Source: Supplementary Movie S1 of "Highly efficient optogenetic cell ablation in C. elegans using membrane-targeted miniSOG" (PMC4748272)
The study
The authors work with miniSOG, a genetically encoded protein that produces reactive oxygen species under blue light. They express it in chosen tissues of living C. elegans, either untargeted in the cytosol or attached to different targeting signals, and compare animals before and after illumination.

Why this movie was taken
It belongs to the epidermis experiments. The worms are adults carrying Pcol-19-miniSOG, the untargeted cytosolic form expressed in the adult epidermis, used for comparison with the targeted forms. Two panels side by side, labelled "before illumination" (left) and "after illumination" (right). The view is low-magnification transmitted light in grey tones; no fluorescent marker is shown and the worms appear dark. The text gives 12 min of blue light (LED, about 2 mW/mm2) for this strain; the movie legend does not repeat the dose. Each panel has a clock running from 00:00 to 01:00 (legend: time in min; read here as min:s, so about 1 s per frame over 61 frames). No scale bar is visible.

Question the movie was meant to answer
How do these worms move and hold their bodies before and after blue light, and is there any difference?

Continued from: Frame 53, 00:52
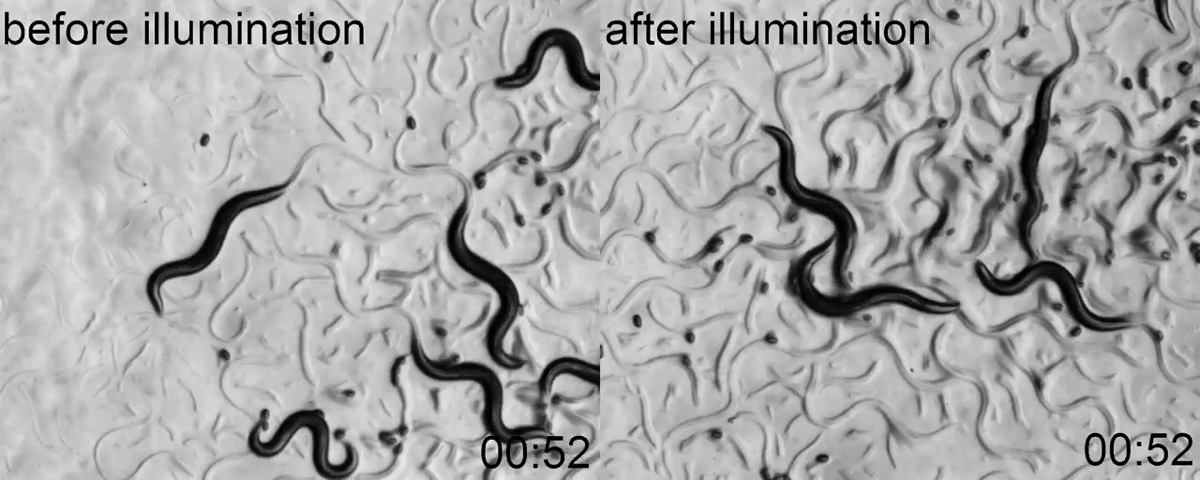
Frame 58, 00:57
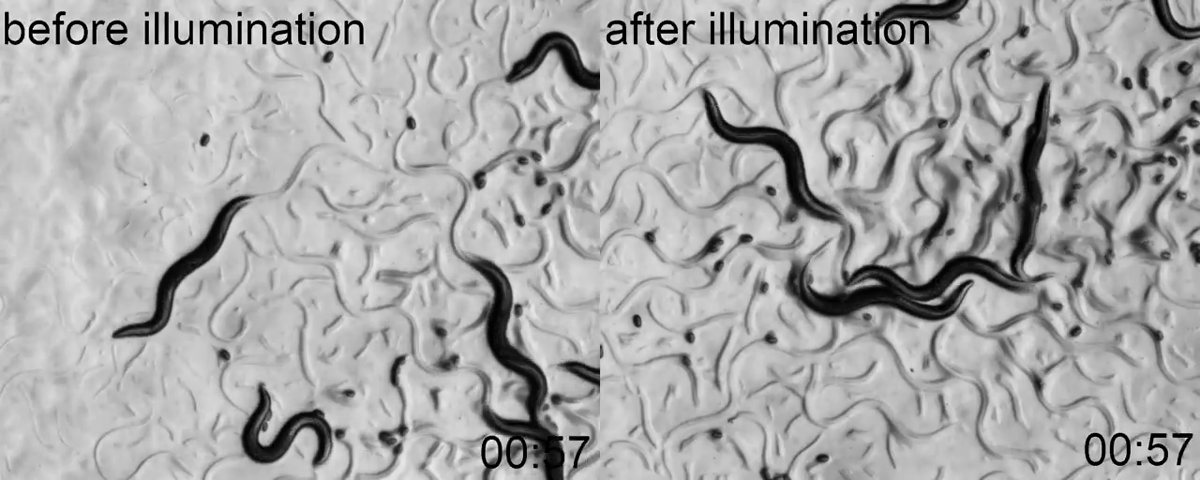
Contact between illuminated worms does not interrupt their crawling rhythm. The worm from the right edge advances about half a body length, and its head dips onto the resting neighbour's front at 54 s, lifts by 56 s and dips again at 57 s, one cycle in about 3 s, matching the unilluminated newcomer's earlier pace. Its body follows even while pressed against one worm and touched behind by another, so its muscle, skin and cuticle can work against extra drag.

The neighbour gains little ground but curls its tip toward the passing worm, perhaps a touch-evoked or spontaneous head movement. The runner draws its tail clear, so it did most of the recent sliding in that pair.

Before illumination, the adult that came from the right edge at the start slows to about a quarter body length while still swinging its head. The newcomer, still moving, slips out of the field as the adult that had earlier backed up advances over its rear. The formerly ringed adult reshapes its deep S almost in place. Speed again varies within each group, without a consistent sign of skin failure.

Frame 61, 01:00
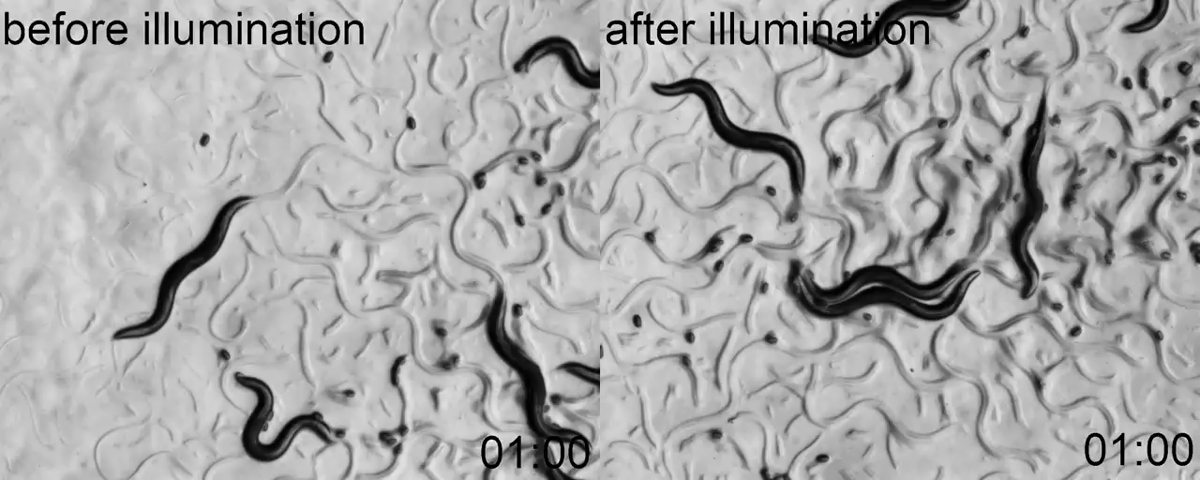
Illuminated epidermis still supports coordinated crawling as the movie ends. The worm from the right edge slides about a third of a body length along its neighbour, and the two now lie side by side with their bends nested in phase. In other work, contact can align the undulations of neighbouring worms; here this may also be one worm fitting the other's shape. The runner advances about a quarter of a body length, its head swinging sideways while its tail follows the groove. The upper worm mainly shifts its lower end as the crossing tail clears it, and another worm crawls in along the upper edge.

Before illumination, the slowing adult comes almost to a full pause, the adult that had earlier backed up keeps advancing, and the formerly ringed worm swings one end outward and opens its other hook.

Both groups therefore show active and quiet states without a consistent difference in posture or crawling. Untargeted cytosolic miniSOG probably leaves the skin mechanically adequate, through buffering, distance from vulnerable sites or insufficient oxidant. One minute cannot distinguish these or exclude subtle or delayed injury.

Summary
Adult C. elegans crawl by alternately contracting dorsal and ventral body-wall muscle. From other work, the epidermis carries that force to the cuticle, while internal pressure keeps the body stiff. Here miniSOG sat free in epidermal cytosol, where blue light should make short-lived oxidants.

At 00:00 unilluminated adults held deep bends and most illuminated adults shallower waves, but by 00:04 both groups were crawling. In both, the tail followed the head's track through nearly fixed bends, so muscle waves gripped the lawn with little slip. One quiet illuminated worm resumed crawling twice, by 00:14 and 00:27, and led with either end at different times. Another illuminated adult slid to and fro along its track, then backed up, turned sharply and ran forward between about 00:21 and 00:37, probably a reversal and reorientation. An unilluminated adult also backed up in three bouts between 00:18 and 00:40 before crawling forward again, and another coiled tightly for long periods, then opened after 00:50. By 01:00 two illuminated worms lay side by side after crawling in contact. The skin therefore appears to have remained mechanically adequate, probably because cytosolic oxidation was buffered, weak or far from vulnerable structures.

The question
Before and after illumination, the worms crawl in S-shaped waves, pause, back up, bend sharply and resume. I see no consistent difference in movement or posture, and no paralysis or collapse after light. Frames 00:16 and 00:37 show illuminated worms changing position and direction; 00:49 and 01:00 show the later entrant advancing and the pair still bending. Unilluminated worms also rest, as in the coil at 00:49. Over 3 s the worms' silhouettes shift by a similar share in both groups, about 0.32 before and 0.35 after light (1 would be complete displacement).

The same view can reveal paralysis. In the paper's companion movies of the mitochondrial and PH-targeted forms, described there as paralysed after 10 and 2 min of light, illuminated worms lie in shallow, nearly fixed curves, travel little or not at all, and shift by only about 0.13 to 0.16.

The movie clearly excludes widespread paralysis in the animals shown, but only partly answers whether there is any difference. Few worms, one minute, possibly different individuals and no stated delay after illumination leave subtle or later damage untested. It cannot show whether oxidants formed, so the contrast with the targeted forms shows that location or local oxidant yield matters without separating the two.

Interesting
First, the deepest and longest coils belonged mainly to one unilluminated worm (00:37, 00:49), although illuminated worms also bent sharply. Mild skin stiffening or fewer turns after light could explain this, but individual variation is likelier. My confidence in a treatment effect is low. Tracking body curvature in the same worms before and after light, with illuminated non-transgenic controls, would test it.

Second, two illuminated adults nested with bends in phase at 01:00. Contact may align their rhythms, or one body may simply fit the other. The nesting is clear; its cause is uncertain. Phase tracking before and during contact, in wild-type and touch-defective worms, would separate these.

Third, adults in both groups switched between long pauses and crawling. This could be ordinary dwelling and roaming on food. I am confident of the switching, less so of the state. Longer recordings with and without food would test this, and would show whether skin oxidation alters pause length through skin-to-neuron signalling.

